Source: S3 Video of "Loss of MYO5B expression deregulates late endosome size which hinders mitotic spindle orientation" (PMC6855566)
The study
The authors knock out MYO5B, which encodes a recycling endosome-associated myosin, in human intestinal epithelial Caco-2 cells with CRISPR-Cas9, and use fixed and live imaging to test what this does to cell division.

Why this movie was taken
It is one of the live recordings used to measure the spindle axis in the x-y plane, with dividing knockout cells sorted by whether or not they contain a large vacuole (over 1 µm). The printed label, "MYO5B-/- vacuole(-)", means a knockout cell classed as without one; neighbouring cells are also in view. β-tubulin-GFP (green) marks microtubules, including the spindle; histone2B-mCherry (shown orange-red) marks chromosomes. Single panel, laser scanning confocal, 40× oil objective. The methods give one image every 6 to 8 min; the printed clock runs from 0 to about 4 h. Scale bar 2 µm.

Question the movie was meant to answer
Does the spindle axis change direction between the onset and the end of metaphase in this cell, and by how much?

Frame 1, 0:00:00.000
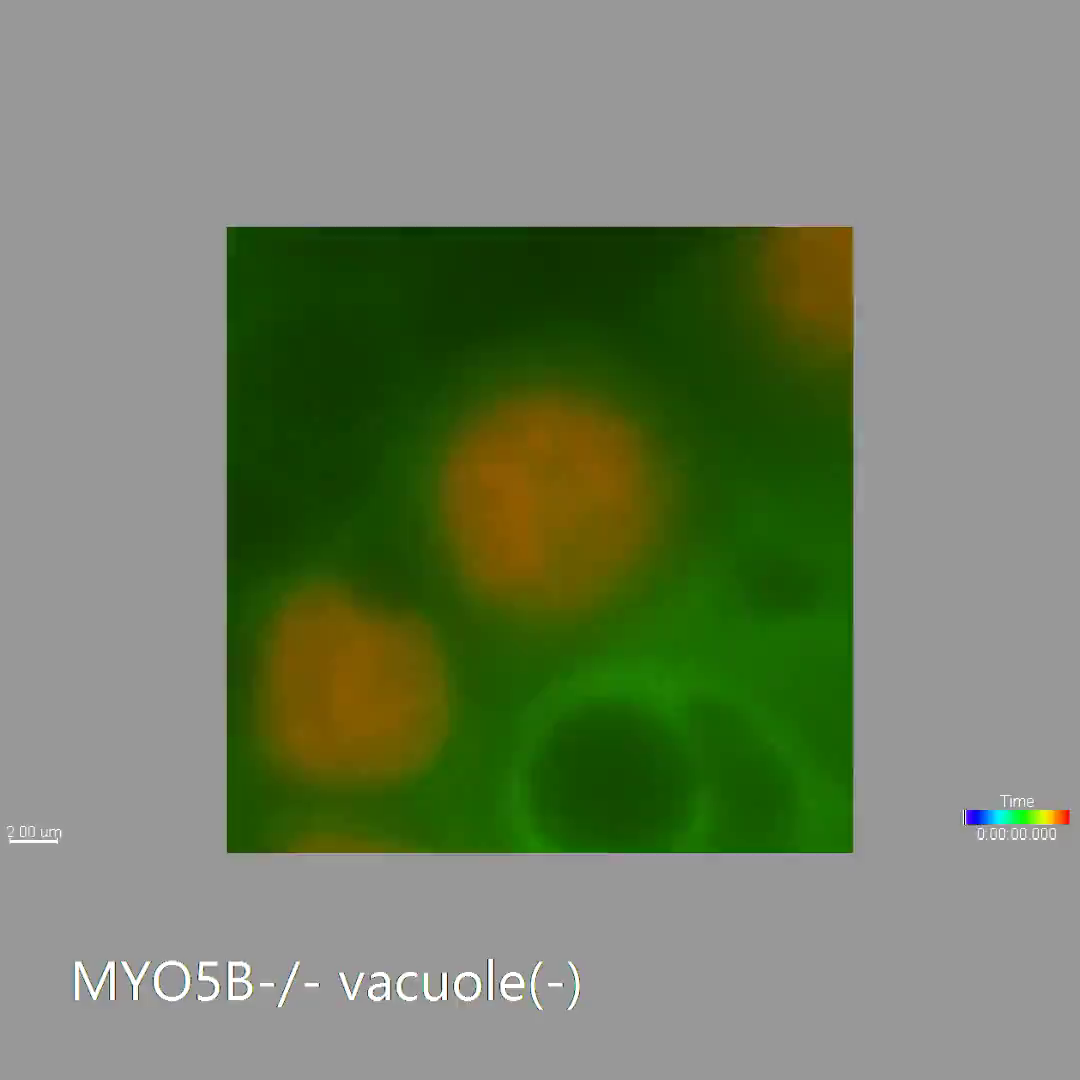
These are Caco-2 intestinal epithelial cells lacking myosin Vb, a motor that normally works with recycling endosomes to move membrane cargo toward the cell surface. When such a cell divides, its microtubules reorganise into a bipolar spindle that captures and aligns the chromosomes. In other epithelia, astral microtubules pulled by cortical dynein turn the spindle and hold it on an axis, and that axis decides where the daughters lie. The experiment asks whether the axis holds or turns during metaphase without myosin Vb, here in a cell classed as having no large vacuole, so that effects of losing the motor can be weighed against those of a bulky vacuole.

The central cell, probably the one to be followed, has not yet entered visible mitosis. Its histone2B fills a rounded nucleus about 9 µm across, with only mild unevenness and no separate condensed chromosomes, and β-tubulin is diffuse around it with no spindle poles. It is therefore in interphase, or at most very early prophase, and has no spindle axis to measure. A neighbour holds large round compartments, the clearest about 7 µm wide, that lack histone2B and exclude tubulin, with tubulin enriched at their edges. These are probably vacuoles, whereas none is evident in the central cell in this plane.

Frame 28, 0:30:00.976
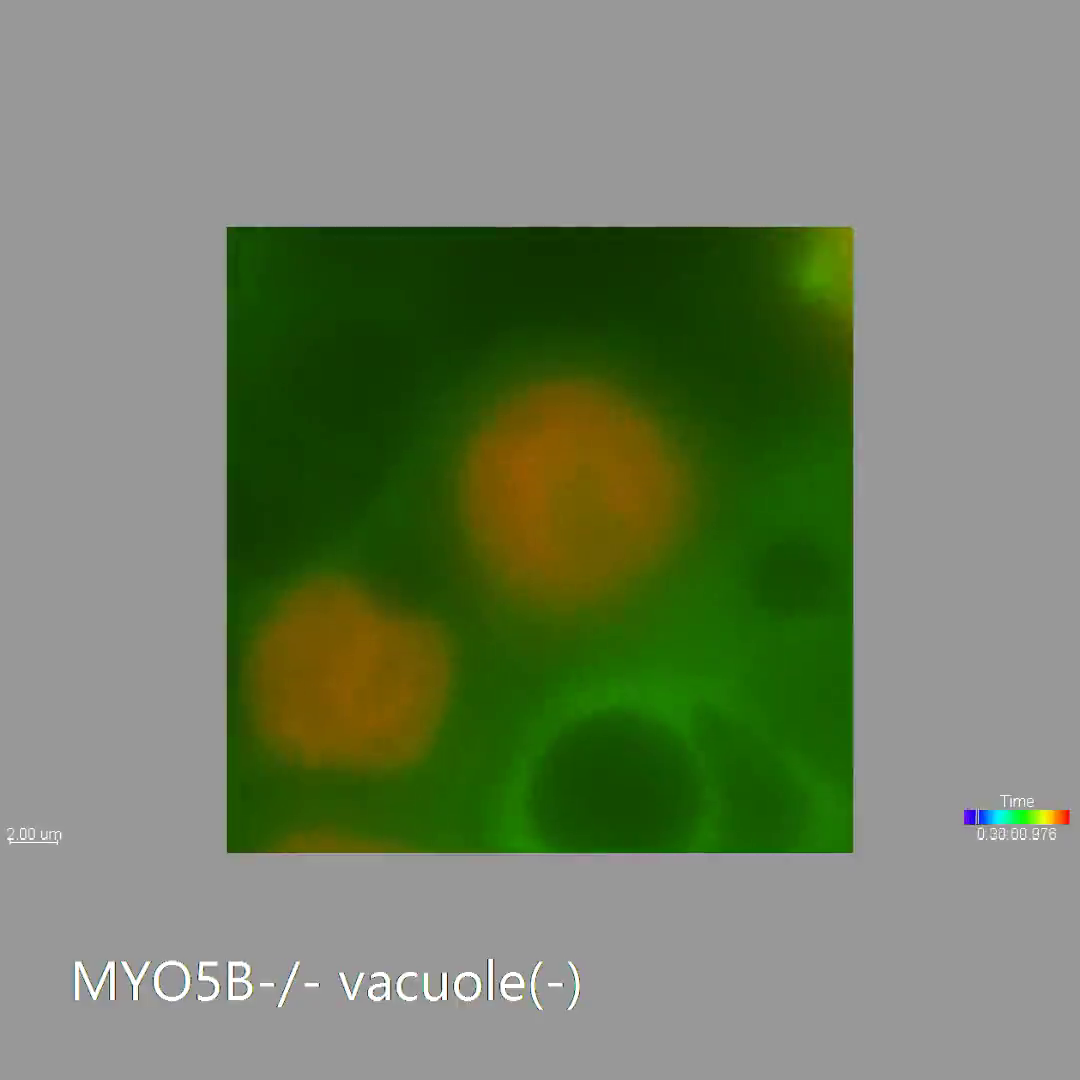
A neighbour at the edge of the field has entered mitosis, while the central cell has not. At the start, that neighbour's histone2B was spread through a smooth nucleus. By about 12 min it had become bright, compact chromatin, and from about 18 min a bright tubulin focus stood beside it, probably a spindle pole or part of a half-spindle. The likely sequence is mitotic kinases driving chromosome condensation, then nuclear envelope breakdown letting microtubules reach the chromosomes. These knockout cells can therefore still condense chromosomes and concentrate tubulin next to them. Too little of this cell is in view to read its spindle axis, and its chromatin has now mostly left the field.

The central cell keeps a rounded nucleus of nearly unchanged size with no tubulin foci. A histone-poor patch inside it, probably a nucleolus, is still present, which fits interphase rather than late prophase. The adjacent cell's large compartment also persists at about 7 µm, as expected of a stable vacuole.

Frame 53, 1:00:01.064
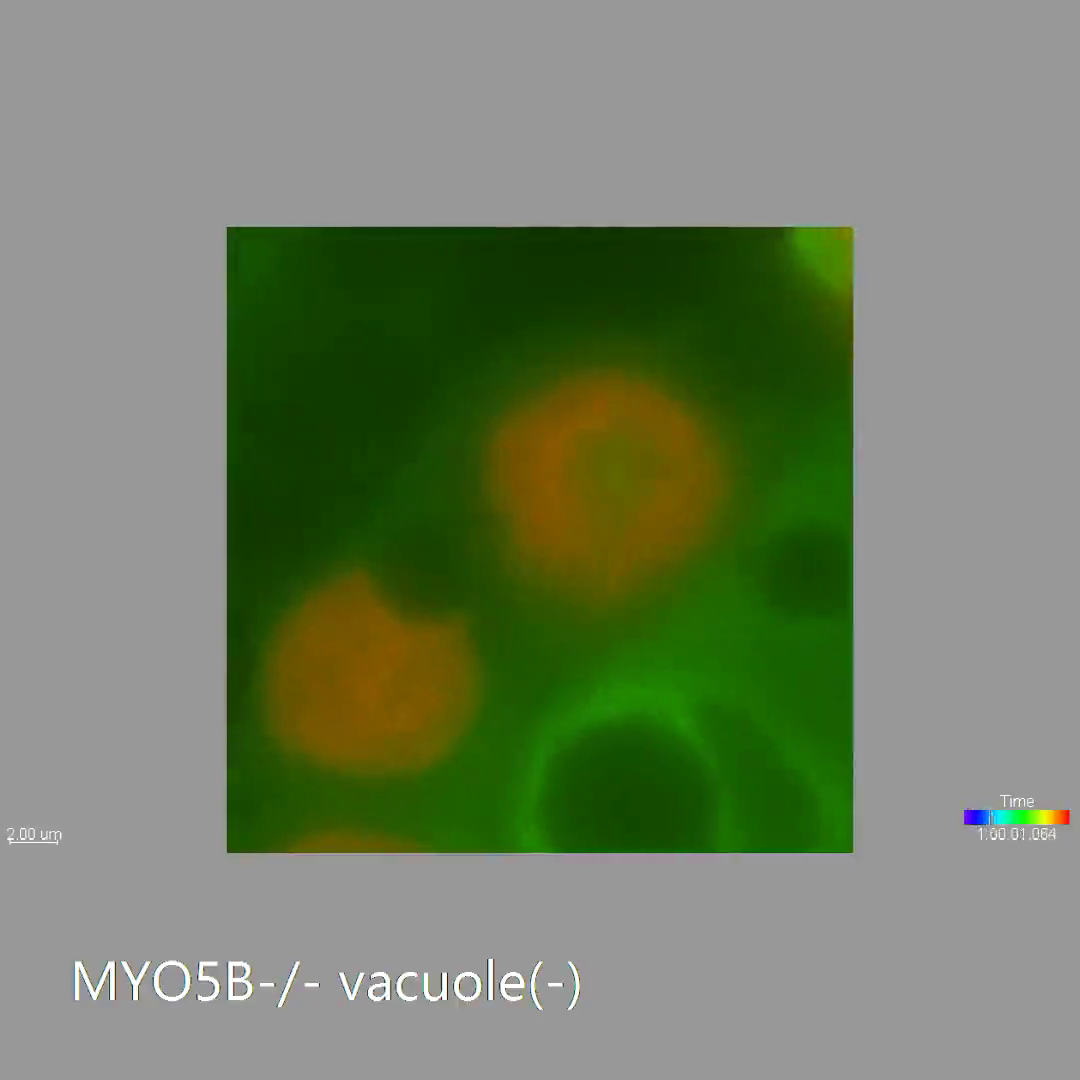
The central cell is probably in late G2 or at the very start of prophase: its nucleus has widened slightly, from about 9.5 to 10 µm, its chromatin is still smooth, and a faint β-tubulin focus appears by 1:00 inside the histone-poor patch. The patch has become more central and sharply bounded, and from about 54 min it holds slightly more tubulin than the rest of the nuclear area. A nucleolus is therefore less likely than it seemed. A hollow in the nucleus that holds the centrosomes would explain both signs, and centrosome-driven dents of the nuclear envelope are reported around the G2 to M transition in other cells [PMC10791920]. One faint focus cannot prove this, and centrosomes lying above or below the nucleus could look similar. There is still no spindle axis to measure.

The neighbour beside it has a nucleus that is being indented. A shallow notch at 30 min has become a smooth, rounded hollow, cupping a compartment about 4 µm wide that lacks histone2B and is low in tubulin, most distinct from about 54 min. This is probably a vacuole enlarging, or moving into this plane, and pressing on the nucleus. It probably belongs to the neighbour, though the cell boundary is unresolved. The 7 µm compartment persists, with tubulin still concentrated around it, probably as microtubules displaced to its edge.

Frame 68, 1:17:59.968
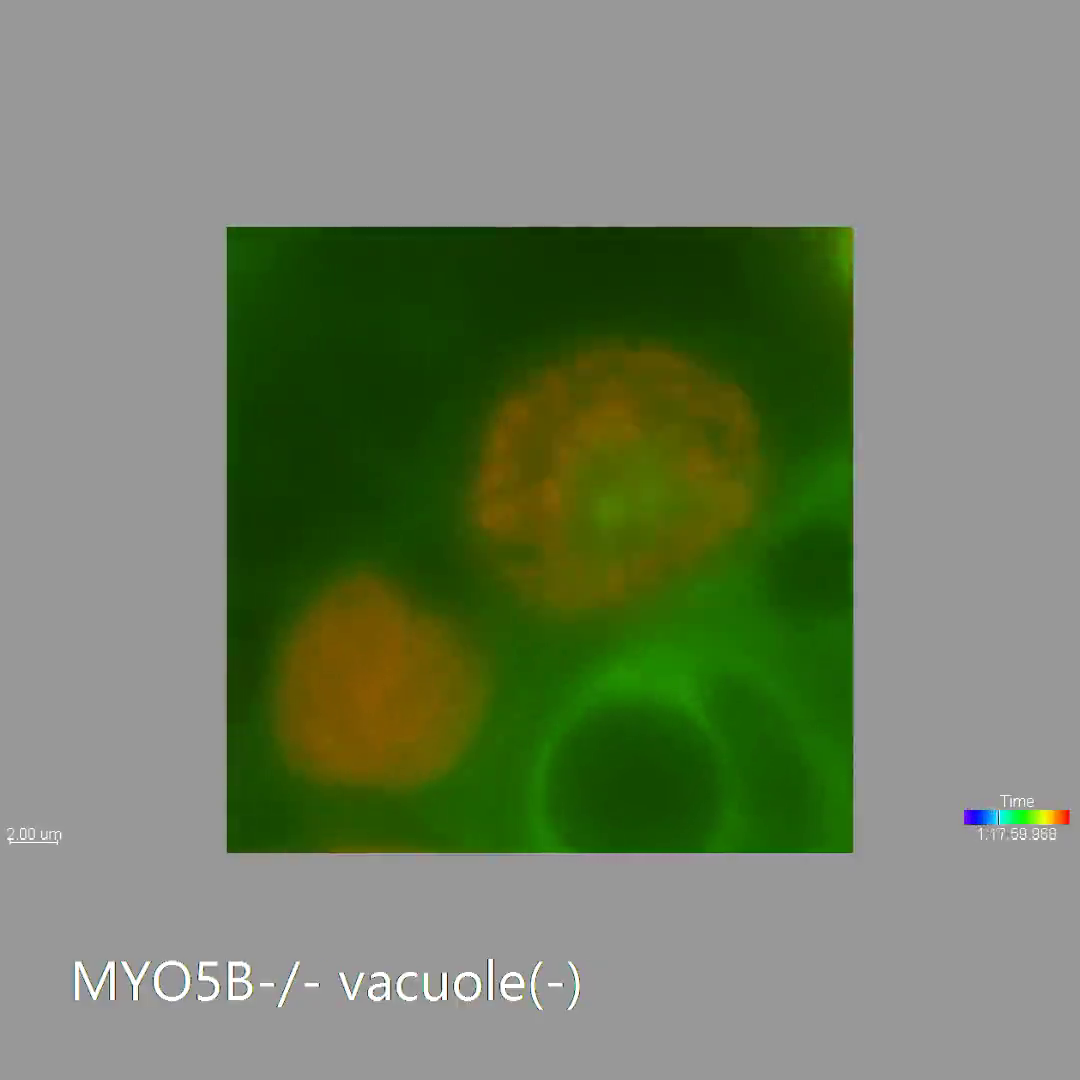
The central cell has now entered prophase: its centrosomes have become more active and its chromosomes are condensing. The single β-tubulin focus brightens by 1:06, and by 1:12 two foci, a little over 2 µm apart, stand in the histone-poor hollow while the chromatin around them is still smooth. They are probably duplicated centrosomes nucleating more microtubules as mitotic kinases recruit γ-tubulin, which strengthens the reading of a nuclear hollow that holds centrosomes. By 1:18 the histone2B has resolved into coarse threads and clumps, many near the nuclear edge, and the nucleus has widened from about 10 to 12 µm, through swelling, flattening or a change of plane. One focus stays clear within diffuse tubulin; the other, about 2 µm away, is fainter, perhaps tilted out of plane. The centrosomes have therefore not yet moved apart. Whether the nuclear envelope has broken down is unclear, and there is no metaphase axis yet.

In the neighbour, the nuclear notch has become shallower, although the tubulin-poor compartment beside it can still be made out. The nucleus has therefore probably shifted or relaxed against it, or a blurred part of the nucleus now overlies the notch.

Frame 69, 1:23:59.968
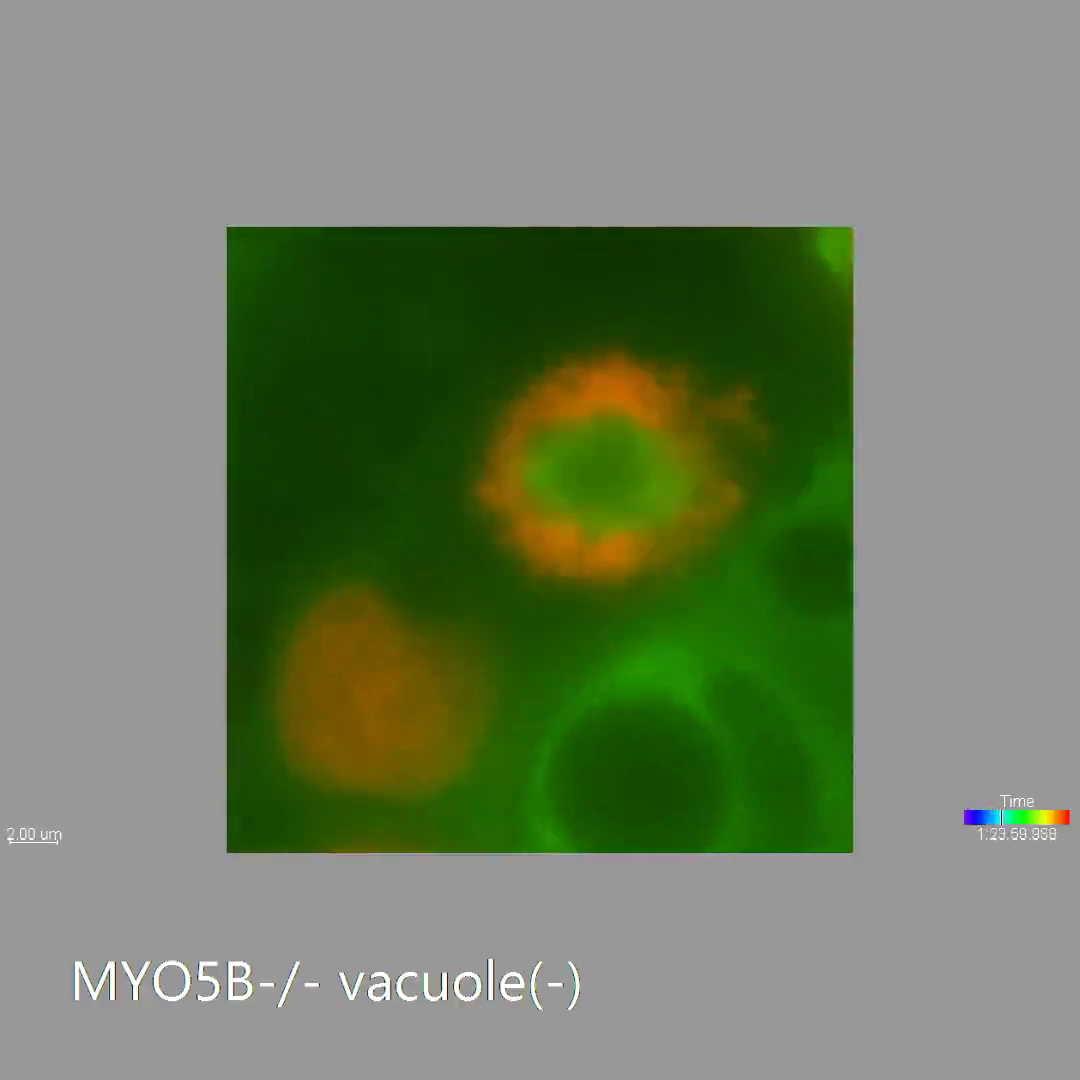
The central cell has moved from prophase into prometaphase within six minutes: its nuclear envelope has almost certainly broken down, and microtubules are now organising the chromosomes. The threads of histone2B have compacted into a brighter, ragged ring about 9 µm across, surrounding a tubulin-rich area of roughly 6 by 5 µm. In other human cells, chromosomes often form such a ring around the young spindle, where their kinetochores readily meet microtubules. A few chromosomes still straggle outside one side of the ring, so alignment is incomplete.

Tubulin is strongest in two lobes about 5 µm apart at opposite sides of the ring's interior, probably the centrosomes moving apart, which kinesin-5 usually drives. The dimmer middle holds more tubulin than the neighbour's vacuole, so it is unlikely to be one. The lobes suggest a provisional axis, but a tilted or nearly end-on spindle could look similar. Without a metaphase plate, the axis measurement cannot start yet.

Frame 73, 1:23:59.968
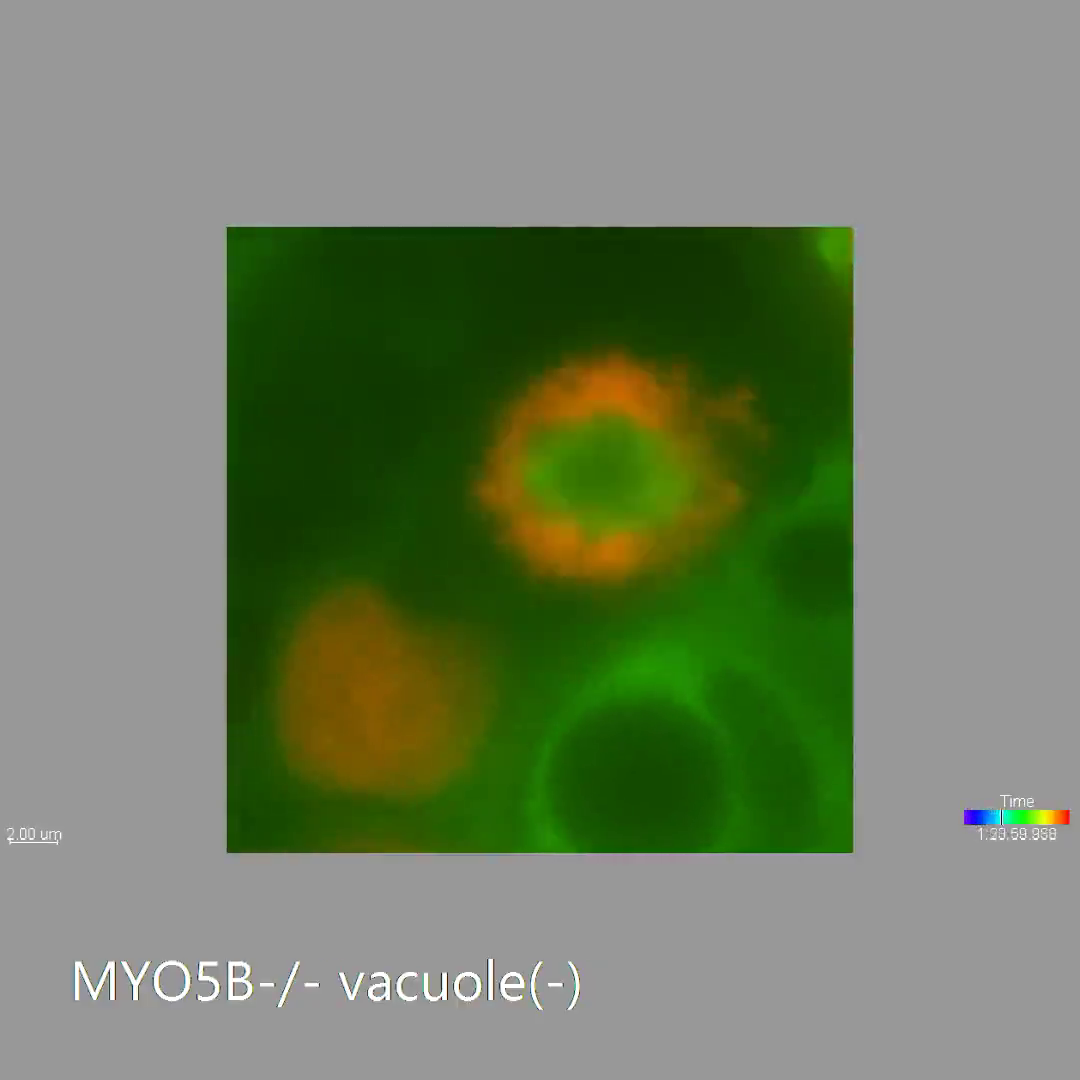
The central cell is still at the same recorded moment of prometaphase, since the clock has not advanced and the ragged chromosome ring, its stragglers and the tubulin-rich interior are all unchanged. Living prometaphase chromosomes normally shift within seconds to minutes as microtubules catch and release their kinetochores, so this exact match reflects a repeated time point. It is not evidence of a stalled spindle or of a stable axis.

The cell still has no metaphase plate, so the axis measurement has not begun. The two tubulin lobes remain only a provisional guide to where the poles lie. The next recorded time point should help show whether the ring is a plate seen nearly end-on, or chromosomes still gathering around a spindle that lies closer to the imaging plane.

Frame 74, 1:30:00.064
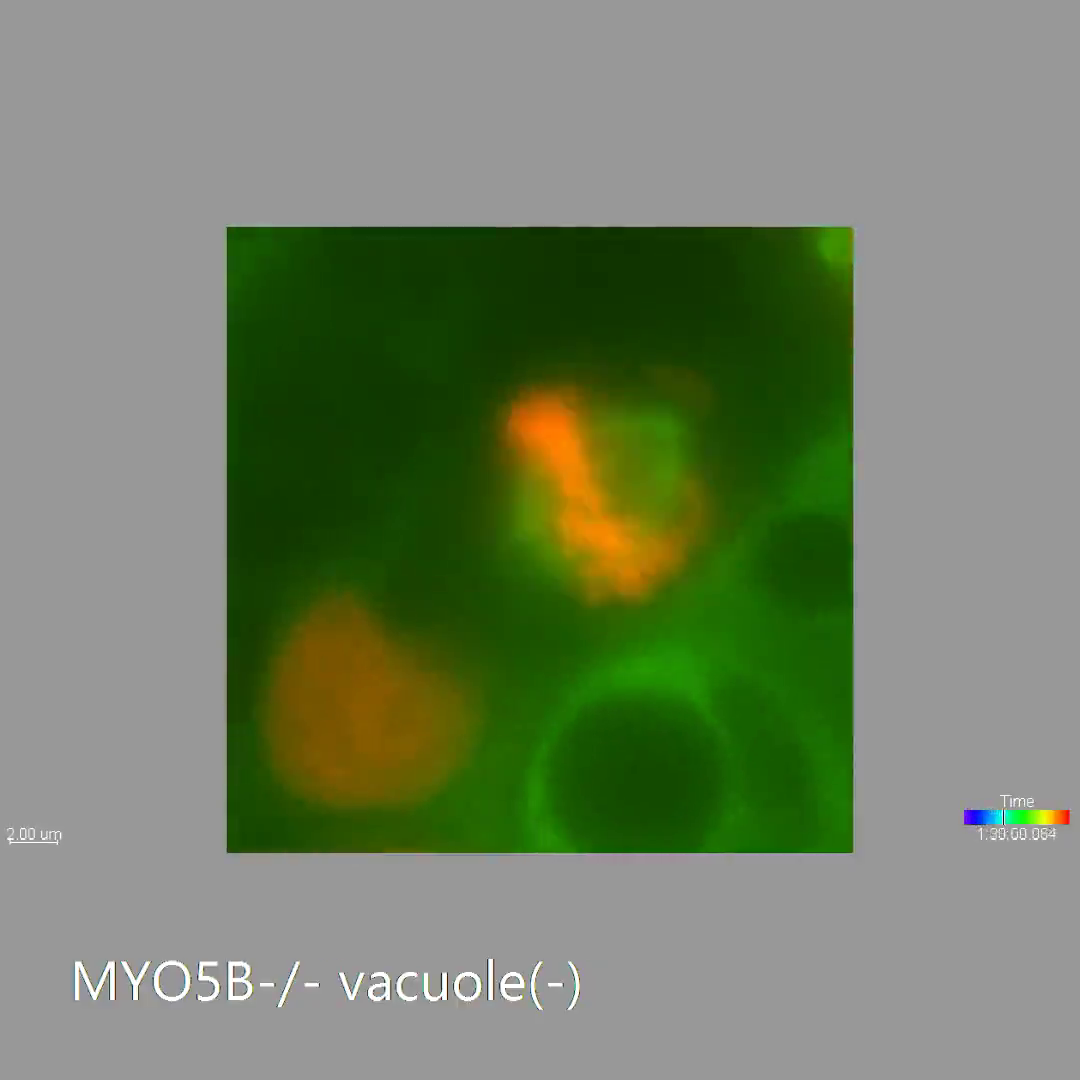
The central cell has gathered most of its chromosomes at the spindle equator and is now in late prometaphase or early metaphase. Within six minutes the ring of histone2B has become a brighter, compact band about 9 µm long and 2 µm thick, with β-tubulin on both sides, as in a bipolar spindle seen largely from the side. Kinetochore motors and microtubule growth probably drove this congression. Alone, it need not explain the change: a chromosome ring seen nearly end-on that tipped into the plane would also give a band as long as the ring was wide.

Alignment is unfinished, because one end of the band curves toward the larger tubulin zone and a faint clump lies beyond it.

The tubulin zones, centred roughly 6 to 7 µm apart, give the first usable axis, nearly perpendicular to the band. It lies about 40° from the provisional lobe axis, but that shift preceded a clear plate, so it is not metaphase rotation; this axis is the likely baseline.

